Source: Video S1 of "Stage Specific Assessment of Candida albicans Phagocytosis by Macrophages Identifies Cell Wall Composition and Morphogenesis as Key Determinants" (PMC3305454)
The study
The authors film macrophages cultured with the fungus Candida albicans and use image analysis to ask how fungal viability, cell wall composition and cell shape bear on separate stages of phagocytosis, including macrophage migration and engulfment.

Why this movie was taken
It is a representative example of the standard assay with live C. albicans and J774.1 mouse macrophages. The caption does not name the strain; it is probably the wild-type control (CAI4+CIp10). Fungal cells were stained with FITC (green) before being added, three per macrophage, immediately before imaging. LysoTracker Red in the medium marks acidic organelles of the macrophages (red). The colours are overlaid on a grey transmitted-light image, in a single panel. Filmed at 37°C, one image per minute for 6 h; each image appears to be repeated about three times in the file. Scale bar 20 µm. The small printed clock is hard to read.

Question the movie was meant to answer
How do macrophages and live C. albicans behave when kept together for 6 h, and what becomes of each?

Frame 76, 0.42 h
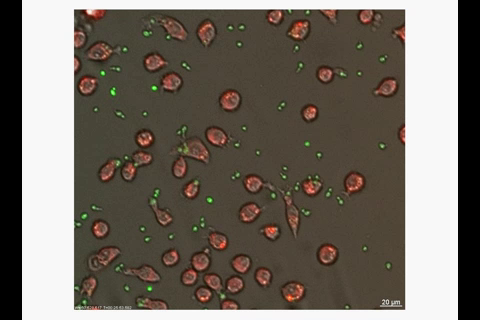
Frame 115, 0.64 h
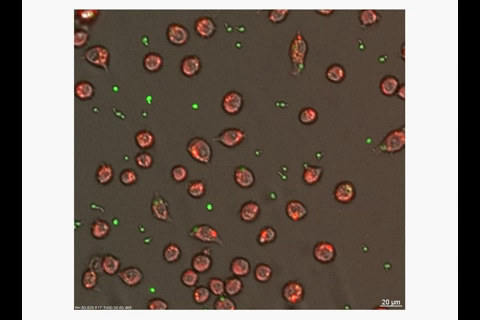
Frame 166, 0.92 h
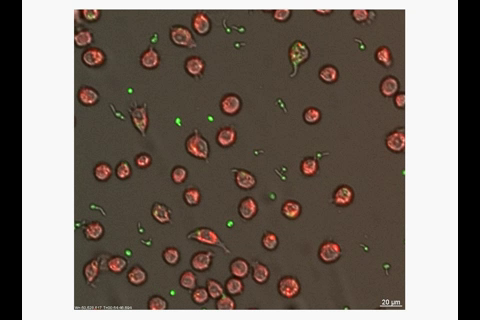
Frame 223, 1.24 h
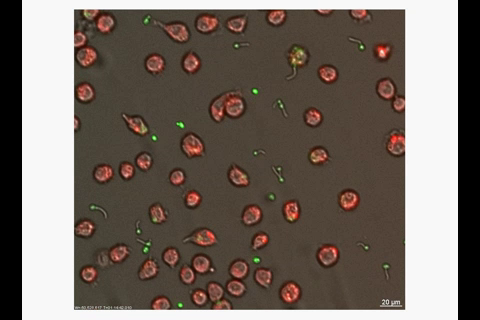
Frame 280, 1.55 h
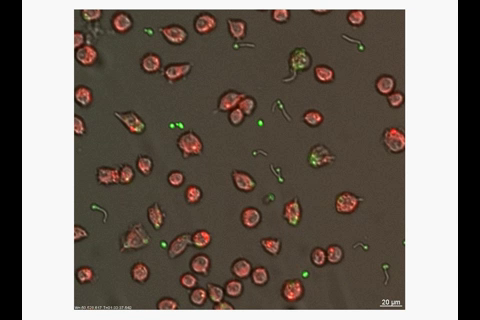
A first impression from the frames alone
A clump-fed macrophage bristles, smooths out again, and stays LysoTracker-rich to 6 h with no lasting hyphal outgrowth. Seen: this macrophage covers a FITC-labelled clump by about 0.5 h and develops stiff-looking points at about 1.54-1.97 h, just as heavily loaded neighbours fail. By 2.06 h its edge is smoother. It is round and LysoTracker-rich from 3.53 h, divides at about 4.43 h, rejoins at about 5.20 h and hunts again by 5.83 h. Known: live Candida can germinate inside phagosomes. Inference: this host may have folded, arrested or killed its cargo, or expelled it unseen, so bristling need not be a one-way step to lysis. It is the best candidate here for successful containment, which the notes do not single out. FITC spots at 3.94 and 6.00 h leave open that some fungus persists.

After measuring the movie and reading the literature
Surviving macrophage ate a mixed yeast load
One macrophage that looked as if it had beaten a Candida load had eaten a mix of dim yeast, of the kind that sprouts, and very bright yeast, of the kind that did not sprout in this film, so its survival does not show that it contained growing fungus; its failed division, with the halves fusing again, is already published.

What could not be tested comes first. There is no viability marker, no other host fed bright yeast was followed, and fate against load was not counted across hosts. Why this macrophage lived is therefore unknown. All that follows concerns one cell.

The life history is real. The same macrophage can be followed by eye from early uptake to 6 h, with automatic tracking lost in 66 of 511 frames. It is red-rich, survives, and no long hypha is seen to emerge.

What it ate makes containment hard to claim. Free yeast at 1.14 h fall into two kinds: 5 of 5 bright ones have no germ tube, against 11 of 12 dim ones with one. The first meal includes a bright pair, at least one or two dim yeasts and a pair of intermediate brightness. The first reader missed a second meal: at about 1.6 h, during the 'bristling', the cell takes in another bright pair that had been free and ungerminated for about 74 min. Its green then fades within about 13 min. That bright means dead is inference, and for the first pair rests on brightness alone. Roughly half of the load was bright, not most of it.

The points at 277-361 are few and blunt, and some belong to the capturing arm. Two neighbours show points too, but their load is unverified, and a third comparison cell was probably loaded. A lysing neighbour looks different, with straight hyphae radiating from green yeast. Whether any point held a short hypha is unresolved.

Several results favour a persisting cargo. Dim yeasts were eaten. At about 4.4 h division begins and the halves fuse again some 47 min later, with green spots near the furrow and a thin spike. The same laboratory reported that 35.9% of 147 divisions fail with live Candida, with re-fusion after 44.6 min, hyphae spanning both daughters, and failure in only 0.7% after UV-killed yeast. Brief green flickers elsewhere make the furrow spots weak evidence by themselves. Green loss is also a poor test of death, as live and killed cargo both acidify within minutes in published work.

Survival needs no special cause: in a similar assay 25% of macrophages lysed by 6 h. Folding and hyphal arrest are known. The passages and Figures 1, 3, 6 and 7 of the source paper do not follow host fate; Figures 2, 4 and 5 and Video S4 were not opened. I rate the observation partly confirmed, the containment reading undecided, and the case already known in kind. Bright non-germinating yeast should be scored separately before a host is credited with containment.

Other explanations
1) Real containment or arrest of a few viable yeasts or short germ tubes: 0.35. For: dim yeasts eaten, points at 277-361, straight internal lines at 325-367, spike and green spots at the failed furrow. Against: no hypha resolved inside; lines are at the limit of resolution. 
2) Unseen non-lytic expulsion: 0.07. Known (PMC3430864, abstract only). No object seen leaving; the nearby bright yeast was free beforehand; not every minute inspected. 
3) Identity swap: 0.03; against by continuous crops. 
4) Bleaching or display artefact for the vanished green: 0.05. The bleaching control is thin: one extracellular bright yeast near (218,214), still 89-117 at frames 709-1077. Brief green patches at 409, 669-679 and 709 are not reliable evidence of cargo, which also weakens the furrow spots.

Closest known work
Nearest: PMC3430961 (opened), same laboratory, J774.1 cells, dyes and 1-min imaging. 35.9% of 147 mitoses with live Candida fail; daughters re-fuse after 44.6 +/- 3.3 min, hosts may live. Same: furrow, joined lobes, re-fusion at about 47 min. Differs: hyphae spanned both daughters there; none is resolved here. Left as new: nothing firm. 
PMC4324242 (opened in part): killed Candida acidify faster and more often; there death was imposed, here it is guessed. 
PMC4363425 (opened in part): 25% lysis by 6 h in untreated macrophages; not selected for heavily loaded hosts. 
PMC8053999 (opened in part): macrophages, including J774.1, fold hyphae; not resolved here. 
PMC11482207 (opened in part): hyphae arrest and swell inside macrophages; no swelling resolved here. 
PMC3430864 (not opened, abstract only): non-lytic expulsion; not seen here.

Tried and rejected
First tracking run used a wrong seed and found nothing (discarded). Solidity as a bristle index: dominated by touching objects. Whole-cell green sum: spikes from passing yeast or channel mismatch at 409, 669 and 709, though background colour was stable. Rate of green loss in S3: only rough, as the drawn track sets a floor of about 40-50. Bristle control: cell A shows a protrusion at frame 425 and was probably loaded, so it is a poor control; cell B and a neighbour ('top', points at 265) remain, 2 cells whose load is not verified. Load against fate: of 10 objects with at least 6 green pixels at frame 205, 6 show hyphae by frame 425 by eye, not blinded; the other 4 were not followed. My first draft said the cargo was 'mostly' non-growing; the count does not support that and it is withdrawn.

